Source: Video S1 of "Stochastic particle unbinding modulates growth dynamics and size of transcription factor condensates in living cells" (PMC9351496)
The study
The authors use confocal imaging, single-molecule tracking, theory and simulations to examine how the progesterone receptor (PR), a hormone-activated transcription factor, moves and is organised in the nuclei of living MCF7 human breast cancer cells.

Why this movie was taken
It is the first, conventional-microscopy look at the receptor before the single-molecule work. MCF7 cells stably express PR isoform B tagged with GFP (shown in grey; brighter means more receptor). They are filmed before and after adding the progesterone derivative R5020 (10^-8 M); black frames mark the addition, and later frames are labelled "+Hormone". Single panel, confocal line scanning; each frame sums 100 images taken every 150 ms, so 15 s per frame. The printed clock runs from -225 s to 2145 s. The printed scale bar is 6 µm, although the pixel size given in the methods (160 nm) would make it about 12 µm, so absolute scale is uncertain.

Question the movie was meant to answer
Does the distribution of GFP-PR within the nucleus change after hormone is added, and if so, how and when?

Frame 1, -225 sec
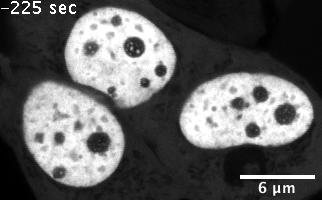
Before hormone, these three MCF7 nuclei hold GFP-PR as a largely dissolved nucleoplasmic pool. PR-B carries nuclear localisation signals, so import outpaces export even without ligand; accordingly the nuclei far outshine the cytoplasm, which keeps only a faint signal. From other work, unliganded PR sits in Hsp90-based chaperone complexes that hold its ligand-binding domain ready. An agonist such as R5020 changes that domain's shape, favouring dimerisation, binding to progesterone response elements and recruitment of coactivators. The experiment asks whether this molecular switch also reorganises the receptor across the nucleus.

At -225 s the receptor fills the nucleoplasm almost evenly, with only fine mottling and no clear array of discrete foci. The large, round, sharply bounded regions that exclude it are most likely nucleoli, dense with rRNA and ribosomal proteins. Inside some of them, notably the largest in the upper nucleus, small pockets contain GFP-PR, perhaps nucleoplasm-like inclusions. Smaller, partly depleted patches could be nuclear speckles, other bodies or compact chromatin; no second marker distinguishes them. Because each frame sums 15 s, rapidly diffusing receptors blur into a smooth background, so evenness does not mean immobility or absence of brief DNA binding. Near-saturated signal could also hide weak clusters.

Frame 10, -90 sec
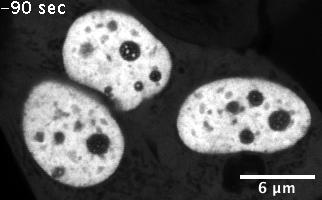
GFP-PR stays a dissolved nucleoplasmic pool through this hormone-free interval: it builds no array of foci and remains excluded from the same nucleoli and smaller patches. The signal dims slightly overall, more likely from photobleaching or a small focus change than from receptor loss. With less saturation, still no clusters emerge, which somewhat weakens the worry that brightness was hiding them.

The nuclei themselves are not still. The right nucleus drifts and its concave side flattens beside the dark cytoplasmic body, while the upper nucleus shifts and gains a notch on its lower right edge; the lower left one barely moves. Cytoskeletal forces transmitted to the nuclear envelope are a probable cause. The nucleoli largely keep their arrangement, as expected if they are held within the chromatin, though the upper-left nucleolus of the upper nucleus becomes fainter, probably by leaving the optical section. Such drift and blurring are therefore baseline, and should not be credited to hormone later.

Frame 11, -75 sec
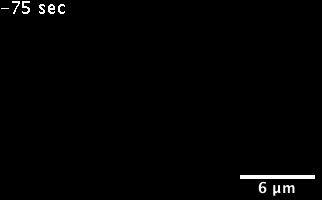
The cells are now entering the hormone-addition step, and the frame is blank because imaging is interrupted, so the receptor's state is unseen and the lost signal says nothing about GFP-PR itself. The frame at -90 s is the last view of the unliganded state: a dissolved nucleoplasmic pool without an array of foci.

R5020 is a small lipophilic steroid, so once in the medium it should cross the plasma membrane without a transporter and reach PR already waiting in the nucleus. No wholesale import is needed first, though the small cytoplasmic pool could also bind hormone and be imported. From other work, R5020 binds PR with roughly nanomolar affinity, so 10^-8 M should eventually occupy much of the pool. Mixing, uptake and binding probably spread occupancy over seconds to minutes, with chaperone remodelling and dimerisation following.

The printed clock is still counting towards zero, which presumably marks nominal addition; pipetting itself is not visible. Any early response could start unseen, and pipetting could shift focus, so a change in brightness or nuclear outline across the gap would be weak evidence for a hormone effect.

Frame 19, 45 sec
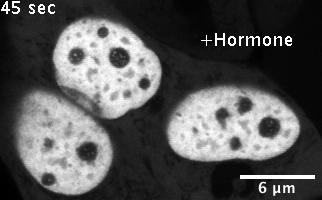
About 45 s after nominal hormone addition, GFP-PR is still mainly a dissolved nucleoplasmic pool. No array of bright foci has formed in any of the three nuclei, and the cytoplasmic signal shows no obvious redistribution. The hormone label starts at 0 s, still inside the blank interval, so the first 45 s of exposure went mostly unseen.

The receptor still avoids the nucleoli and the smaller patches. The optical section has evidently changed across the gap: the upper nucleus's left nucleolus, faint at -90 s, is sharp again, while one small nucleolus in the lower nucleus drops out. The receptor pockets inside the upper nucleus's largest nucleolus also look much weaker, which this shift could explain without any hormone effect.

So hormone has not caused an immediate, wholesale condensation. Ligand binding could already be under way unseen: at 10 nM, occupancy probably builds over tens of seconds to minutes, followed by chaperone remodelling and dimerisation. Brief DNA binding or very small clusters would also blur into the 15 s sum. The dim crescent now seen where the upper nucleus meets its neighbour is probably a fold or thin edge of the nucleus rather than receptor leaving that region.

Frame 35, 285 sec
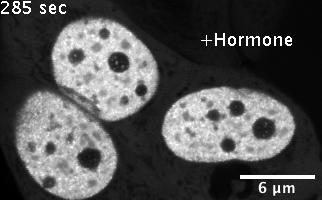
GFP-PR is leaving its smooth, dissolved state and gathering into many tiny foci throughout the nucleoplasm. The pool stays nearly even until about 210 s, is faintly grainy at most by 240 s, and is clearly punctate in all three nuclei by 285 s. Onset at a similar time in separate nuclei, after a smooth hormone-free baseline, fits a response to R5020 better than drift or bleaching, though there is no vehicle control here.

The lag probably covers hormone uptake, binding, chaperone remodelling and dimerisation. The steep onset could mean that clustering begins once enough receptor is activated. To survive a 15 s sum, foci must linger in place, perhaps where PR binds chromatin and coactivators; the frames cannot distinguish such clusters from liquid-like condensates.

Nucleoli still exclude the receptor, and nuclear signal does not rise, so the existing pool is rearranging without obvious extra import. Meanwhile the upper nucleus loses its notch and the smaller depleted patches change shape, partly through continued drift and probable focus change.

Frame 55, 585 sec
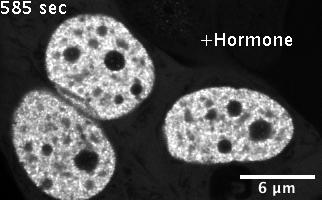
GFP-PR is concentrating further into foci at the expense of its dissolved pool. Grain contrast passes half of its rise by about 315–345 s in all three nuclei, is strong by 435 s and changes only modestly to 585 s. Foci stay small and scattered rather than merging into a few large bodies. That would fit many separate chromatin sites (in T47D cells, 10 nM R5020 for 30–60 min gives about 25,000 PR-bound sites, PMC7354705), but does not rule out small condensates.

The receptor pockets inside the upper nucleus's largest nucleolus fade from roughly half the nucleoplasmic level to about a quarter by 450 s. The dilute signal inside that nucleolus and the lower nucleus's largest also falls relative to nucleoplasm. Probably, activated PR is retained longer on chromatin, draining the mobile receptor from places with few binding sites; a focus shift could contribute.

A weakly labelled neighbouring cell responds too: by about 375 s tiny foci appear where no bright nucleus had been visible, and they strengthen to 585 s. Either PR is accumulating in that nucleus or the nucleus is entering the optical section. In the three bright cells the cytoplasmic signal has barely changed, so redistribution within the nucleus still explains their response best. The crescent beside the upper nucleus now resolves into a punctate strip behind a dark gap, as expected of an envelope fold containing responding chromatin.

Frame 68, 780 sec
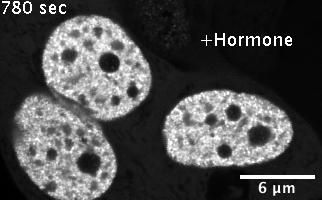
GFP-PR has reached a near-steady clustered state: foci stay small, dense and scattered through all three nuclei from 585 to 780 s, without progressive merging into larger bodies. The main redistribution therefore slows sharply. Once nuclear drift is allowed for, much of the fine pattern recurs from one frame to the next and part of it remains after a minute or more. Many foci thus hold their places for that long, as expected if they sit on slowly moving chromatin. Molecules could still exchange at fixed sites.

Nucleoli remain depleted, and the receptor pockets lost from the upper nucleus's largest nucleolus do not clearly return, which makes a passing focus fluctuation a less likely cause.

A slower change is starting between compartments. Cytoplasmic signal in the bright cells falls by about a tenth while their nuclei lose only about 3%. The weakly labelled neighbour's nucleus brightens into a punctate body with a dark, probable nucleolus by about 675 s. Both would fit liganded PR being imported or retained in nuclei, though a moving focal plane could also bring that nucleus into view.

Where the two left nuclei meet, the strip and dark gap blur into a diffuse band by 720–780 s, and the lower nucleus's left edge softens; a fold or shallow indentation leaving sharp focus explains this better than local receptor loss.

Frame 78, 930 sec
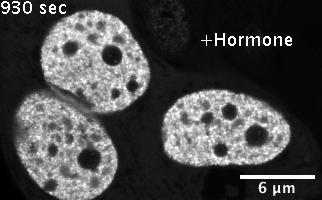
GFP-PR holds its clustered state from 780 to 930 s. Foci remain small and densely scattered in all three nuclei, without obvious merging or return to the smooth pool. With R5020 still present, receptors probably keep exchanging between chromatin-associated clusters and the mobile pool, although summed frames cannot show that turnover. The grain looks finer in the lower-central part of the upper nucleus by 885–930 s, but an elongated depleted patch there fades at the same time, so a changing optical section is likelier than local declustering. Nucleoli still exclude the receptor, and the lost pockets do not clearly return.

The cytoplasm keeps losing signal faster than the nuclei, so the nuclear-to-cytoplasmic ratio rises from about 7 to 8. The weakly labelled neighbour's punctate nucleus brightens further, and a second dim nucleus starts to show from about 840 s. Continued nuclear import or retention of liganded PR would explain these together, but focus drift could help reveal the dim nuclei.

The upper nucleus's facing edge flattens, and a dark gap separates it from much of the dim band. That band occupies the place of the punctate strip seen at 585 s, so it is probably the same fold, now out of focus.

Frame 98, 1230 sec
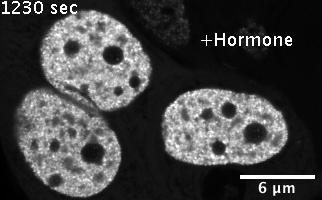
GFP-PR keeps its clustered state from 930 to 1230 s: foci stay small, dense and scattered in all three nuclei, neither coarsening into larger bodies nor dissolving. This fits sustained activation by R5020 with receptors probably exchanging at many chromatin sites. Unchecked droplet growth would be expected to leave fewer, larger bodies. Nucleoli still exclude the receptor; only faint specks show in the upper nucleus's largest one, far weaker than the original pockets.

The receptor's balance between compartments keeps shifting. Cytoplasmic signal in the bright cells drops by almost a fifth while nuclear signal drops about 7%, taking the nuclear-to-cytoplasmic ratio from about 8 to 9. The two weakly labelled neighbouring nuclei become plainer and are punctate. Liganded PR is probably being imported or retained more efficiently; a chimera carrying PR's ligand-binding domain also enters nuclei over tens of minutes to hours after progesterone (PMC10917811). Uneven bleaching or a changing optical section could contribute.

A thin, punctate strip joined to the upper nucleus comes back into view beyond the dark gap from about 1050–1080 s and is distinct by 1230 s, which supports an infolded envelope. The right nucleus's pointed end rounds, without a coincident change in clustering.

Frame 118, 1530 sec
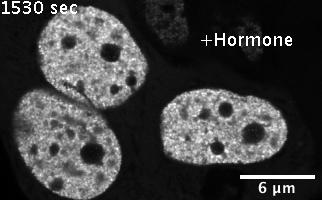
GFP-PR keeps its clustered state in all three nuclei through 1530 s, about 20 minutes after the foci appeared. They remain small and dense, with no growth into large bodies and no return to the smooth pool. Overall nuclear signal dims, mostly probably through bleaching, but the foci's contrast against their surroundings is not lost. Nucleoli remain depleted, and the lost pockets do not return. The cytoplasm continues to dim slightly faster than the nuclei, a slowing continuation of the compartment shift.

The strip beyond the upper nucleus's dark gap thickens and brightens, until by 1485–1530 s it carries the same punctate receptor as the main nucleoplasm. This strengthens the reading of the gap as an infolded envelope, with responding chromatin on both sides. From about 1350 s a thin dark line also joins that nucleus's small right-hand nucleolus to its edge. It could be a narrow envelope invagination, since such channels reach nucleoli in other cells, or compact chromatin anchoring the nucleolus; without an envelope marker this is a guess.

The right nucleus deepens a shallow dent in its upper margin, probably under cytoskeletal force, without a visible change in clustering.

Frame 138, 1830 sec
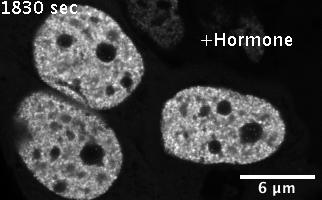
GFP-PR keeps its clustered state in all three nuclei from 1530 to 1830 s, about 25 minutes after foci first became clear. The foci stay small and scattered while overall signal dims slightly, probably through bleaching, and nucleoli remain depleted. Nuclear and cytoplasmic signals now fall almost in step, at a ratio near 10, so the slow shift towards the nucleus is levelling off. With R5020 still present, the balance between clustered and mobile receptor also appears to hold, though turnover remains unseen.

Nuclear shape changes more than receptor organisation. In the upper nucleus, the dark gap becomes a longer, more continuous cleft by 1785–1830 s, separating a punctate strip still joined to the main body, as expected for an infolded envelope. The lower nucleus's dim left margin deepens from about 1680 s into a distinct dark notch, which favours an indentation over a merely thin margin. The right nucleus's upper dent meanwhile becomes shallower. Such opposite changes in different cells suggest local cytoskeletal forces or shifting optical sections, rather than a shared hormone response.

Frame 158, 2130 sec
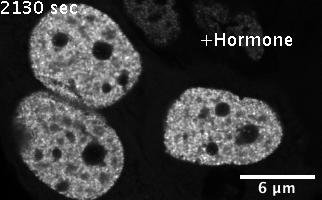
GFP-PR stays in its clustered state to 2130 s, about half an hour after foci first became clear. The foci remain small, dense and scattered in all three nuclei, nucleoli stay depleted, and the smooth pool does not return. The nuclear-to-cytoplasmic ratio stays near 10, against about 6 before its rise. For this movie's question, the response therefore has a fast part, a shift over a few minutes from dissolved receptor to many foci, and probably a slower part, in which receptor moves out of the cytoplasm. R5020 probably keeps PR activated while molecules exchange at chromatin sites, but neither binding nor turnover is resolved here.

The envelope keeps remodelling. The upper nucleus's cleft is distinct until about 2025 s, then narrows and breaks into dark patches by 2085–2130 s as the punctate strip seems to rejoin the main nucleoplasm. The fold is either flattening or leaving the optical section. The right nucleus shortens by about 5% along its length, its upper dent sharpens into a notch and its largest nucleolus becomes teardrop-shaped. Local cytoskeletal force probably deforms nucleus and nucleolus together, though a changing section could contribute. No clear change in clustering coincides with these events. A third weakly labelled nucleus, also punctate, becomes plain in the neighbouring cells.

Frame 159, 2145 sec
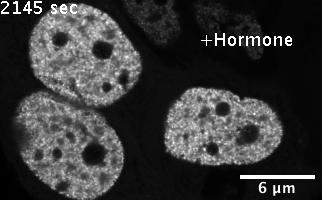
GFP-PR ends the movie in the same clustered state. Over these last 15 s, small foci still fill all three nuclei and nucleoli still exclude the receptor, so the hormone response shows no sign of reversing by 2145 s. Allowing for slight nuclear movement, most of the fine pattern recurs in the second frame, so many foci keep their positions over this interval, as expected if they are tied to chromatin. The remaining differences could be noise, movement or real change. Fixed positions do not mean fixed molecules: exchange between foci and the mobile pool remains a guess that needs single-molecule tracking or photobleaching recovery to test.

The upper nucleus keeps the broken dark remnants of its cleft, and the right nucleus keeps its notch, so neither fold visibly changes over this short interval. The weakly labelled neighbouring nuclei also remain punctate.

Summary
GFP-PR is already in the nucleus of the three bright cells before hormone, so R5020 acts mainly on a waiting pool. From -225 to -90 s the receptor fills the nucleoplasm almost evenly and avoids the nucleoli. From other work, unliganded PR sits in chaperone complexes; agonist binding favours dimerisation, DNA binding and coactivator recruitment.

After the blank addition interval, the pool remains smooth at 45 s and nearly even to about 210 s. Foci are clear in all three nuclei by 285 s, strengthen until about 435 s, and then persist to 2145 s. They stay small and scattered, without obvious growth into a few large bodies, and much of their pattern keeps its place from frame to frame and partly over minutes. Activated receptor is probably retained at many chromatin sites while molecules exchange with a mobile pool, but neither binding nor exchange is resolved.

A slower change follows. From about 450 s cytoplasmic signal falls faster than nuclear signal, so their ratio rises from about 6 to 10 by about 1700 s, probably as liganded PR is imported or retained. Overall signal falls, probably mainly through bleaching. Meanwhile the nuclei drift, fold and dent, without a coincident, clear change in clustering.

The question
Yes. After hormone, GFP-PR changes from a nearly uniform nucleoplasmic pool to many small foci throughout the nucleoplasm. The shift begins after about 210–240 s, is clear by 285 s, half complete by about 315–345 s and largely complete by about 435 s. Compare -225 and 45 s with 780, 1530 and 2145 s.

The movie answers how and when the visible distribution changes clearly, for these three nuclei. It answers cause only partly: near-synchronous onset supports a hormone effect, but there is no vehicle control. It cannot show whether foci are chromatin-bound clusters or condensates, nor exclude earlier clusters too small or brief to survive 15 s summing. In a related receptor, GR, foci need chromatin contact and behave as liquid condensates (PMC7268505), so the two need not exclude each other.

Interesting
Weakly labelled neighbouring nuclei appear as foci only after hormone: one from about 375 s, others from about 840 s and later. Signal at the first rises more than twofold from 345 to 1020 s while surrounding cytoplasm dims. In other cells GFP-PR-B is mostly cytoplasmic without hormone (PMC10917811), so R5020 may drive import here, and clustering may not need high receptor levels. Confidence is moderate, because nuclei could also be moving into focus; z-stacks with a nuclear marker and vehicle control would test this.

GFP-PR pockets inside the upper nucleus's largest nucleolus weaken across the addition gap, partly recover by 180–270 s, then fade to about half by 450 s, as foci strengthen. The early dip suggests focus; the later, lasting loss fits receptor draining to chromatin. Confidence is moderate; z-stacks with a nucleolar marker and vehicle controls would help.

The upper nucleus carries a probable envelope infolding with punctate receptor on both sides: a strip and gap show at about 510–645 s, blur by 780–930 s, return from about 1050 s and partly fade by 2145 s. Force on the nucleus or a moving optical section could explain this. Progesterone with oestrogen also promotes envelope invaginations in endometrial cells, and oestrogen's effect there takes hours (PMC6929123), so a hormone cause within minutes is unproven. Confidence is moderate for a fold, low for its cause. Lamin-labelled z-stacks with and without hormone or cytoskeletal inhibitors would test both.

